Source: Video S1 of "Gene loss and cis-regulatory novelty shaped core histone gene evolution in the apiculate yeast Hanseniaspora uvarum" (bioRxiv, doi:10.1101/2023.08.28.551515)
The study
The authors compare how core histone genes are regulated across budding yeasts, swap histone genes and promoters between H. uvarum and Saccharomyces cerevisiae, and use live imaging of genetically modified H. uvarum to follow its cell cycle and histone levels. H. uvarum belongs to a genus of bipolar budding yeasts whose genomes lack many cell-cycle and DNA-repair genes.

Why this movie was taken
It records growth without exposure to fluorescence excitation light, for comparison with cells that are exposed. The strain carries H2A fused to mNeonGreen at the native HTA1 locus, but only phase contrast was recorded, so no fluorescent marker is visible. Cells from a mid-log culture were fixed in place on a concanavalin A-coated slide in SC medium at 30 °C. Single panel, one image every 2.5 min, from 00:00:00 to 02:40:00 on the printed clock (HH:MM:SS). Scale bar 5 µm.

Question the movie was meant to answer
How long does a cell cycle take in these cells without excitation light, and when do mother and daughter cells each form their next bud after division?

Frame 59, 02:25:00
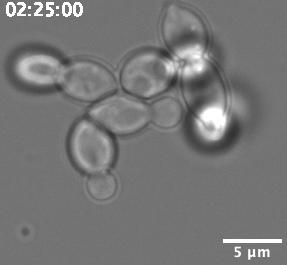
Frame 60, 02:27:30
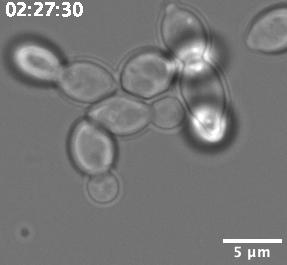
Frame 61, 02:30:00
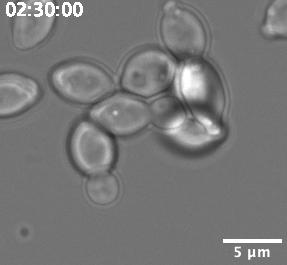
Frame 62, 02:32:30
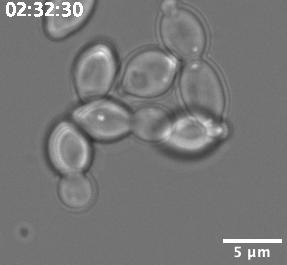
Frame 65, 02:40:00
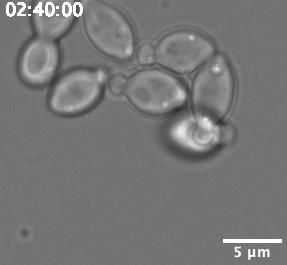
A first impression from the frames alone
Parent and offspring both appear to start new buds while still joined end to end, about 10 min before their snap. Frames: the offspring's free pole is pointed by 02:25:00 and carries a knob at 02:27:30. By 02:32:30 a probable bud is present at the longer cell's opposite pole. At 02:32:30–02:35:00 the two cells are still aligned through a waist, and the swing comes only at 02:37:30–02:40:00. In the earlier clearly seen divisions the snap came before or together with rebudding. Inference: either the septum was finished and wall cutting was delayed by crowding, since the broader cell's bud and the second pair leave just before the snap, or polarity restarted before cytokinesis closed. The second would mean budding is not strictly gated by mitotic exit and cytokinesis, plausible in a genus missing many cell-cycle genes. The movie cannot separate these.

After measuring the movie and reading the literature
New bud starts before the old pair snaps
In one of six yeast divisions followed in this movie, the younger cell grew a new bud 10–12.5 minutes before the pair swung apart; in nine divisions with visible nuclei in the companion movies new buds always came after the nuclei had separated, so late parting of an already divided pair is likelier than early budding, though the key test at this neck could not be made.

The test that would settle this, a membrane or septum marker at the old neck, does not exist for this movie, and granules defeat a septum measurement there. What follows is therefore partly inference.

The visible fact is sound for one cell. The offspring's free end points by frame 59, carries a knob at 60 and holds a growing bud, while the pair remains aligned until 64 and has swung by 65. The lead is 10–12.5 minutes. Among six divisions followed in Video S1, only this one shows a clear bud so far ahead of the swing; three show at least a pointed tip beforehand and three swing first. The claim that the parent also budded is not secure, because its knob may belong to an overlapping relative.

Did budding escape division? Nuclei can be seen only in Videos S2 and S3. In nine of nine divisions scored there, the first new bud followed nuclear separation, by about 25–50 minutes. Five of nine pairs stayed end to end after budding, so staying aligned is common and does not show shared cytoplasm. In the two S2 divisions measured, the neck darkened lastingly before or with the bud.

One result runs the other way. In none of those nine did a bud clearly sit above an unpinched waist, whereas the target waist is still 18–20 pixels wide at frames 62–64. In Video S1, however, waists usually keep that width until the swing, and the companion movies differ in focus, light and drug treatment. I keep about 12% for polarity restarting before the neck closed and about 75% for late parting after completed division. Crowding as the cause is untested: a covering neighbour left just before the swing, but this is one coincidence.

The paper says both cells bud synchronously following cytokinesis; Figs 4C and S8B already show budded pairs end to end, and Fig. 5 adds nothing on the swing. Late parting after mitosis is established in baker's yeast (PMC6181423). What remains new is a single timing in a single pair. Its practical use is a caution: the swing is a poor clock for cytokinesis in these movies.

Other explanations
Polarity restarted before the neck closed (about 12%). For: bud above an unpinched waist in 1 of 6 S1 divisions; Fig. 5H lists lost regulators including Bfa1 and Sic1. Against: 0 of 9 divisions in S2/S3 budded before nuclear separation, and the neck had pinched or bent before or with the bud. These movies speak against budding before nuclear division; they do not measure membrane closure.
Budding before mitotic exit (about 3%): against, 0 of 9 budded before nuclei separated; nuclei in the target pair itself unseen.
Old neck open because of failed or abnormal cytokinesis in this pair (about 5%): against, it did separate by frame 65.
Focus, overlap or lineage error (about 5% for the offspring bud; about 50% for the parent's knob): the offspring was followed from about frame 36 but its neck was covered until 61.
Crowding versus natural variation in wall splitting: both lie inside the favoured explanation and cannot be separated here; aligned budding in open S2 and S3 pairs shows crowding is not required for staying end to end.

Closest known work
Nearest in the same organism: PMC10917516 (opened, passages), the published source paper; same statement of budding after cytokinesis; it does not separate cytokinesis from the swing. Nearest in mechanism: PMC6181423 (opened, passages), S. cerevisiae cells that remain attached after mitosis by undegraded primary septum through Amn1 and Ace2; same uncoupling of division from parting, but genetic, lasting, another species. PMC3582507 (opened, passages): budding and Cdc24 phosphorylation advanced in gps1 deletion; a mutant, with rebudding at the old neck. PMC6528967 (opened, passages): Hanseniaspora gene losses, including WHI5, MAD1, MAD2 and APC parts. PMC4951512 (opened, passages): review, nothing matching found. PMC4309424 (abstract in search only): ACE2 loss leaves cells attached.
Left as new: only the timing, bud 10–12.5 min before the swing in 1 H. uvarum pair with an unpinched waist.

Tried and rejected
Septum contrast at the target: unusable, granules dominate. The same measure finds the band elsewhere (16–26 grey levels at frames 45–46) but not cleanly in the first pair or broader-cell division. Neck width as a closure sign in Video S1: uninformative, near 20 px until the swing in most divisions. Registration to assign the second knob: inconclusive. A first S2 neck script returned nothing and was rerun in simpler form. The S2 neck brightness also dips near 94 at frame 48 in the second division before recovering to 118, so a single low value is not proof of closure; only the lasting drop was used. Literature searches gave no direct report for Hanseniaspora.

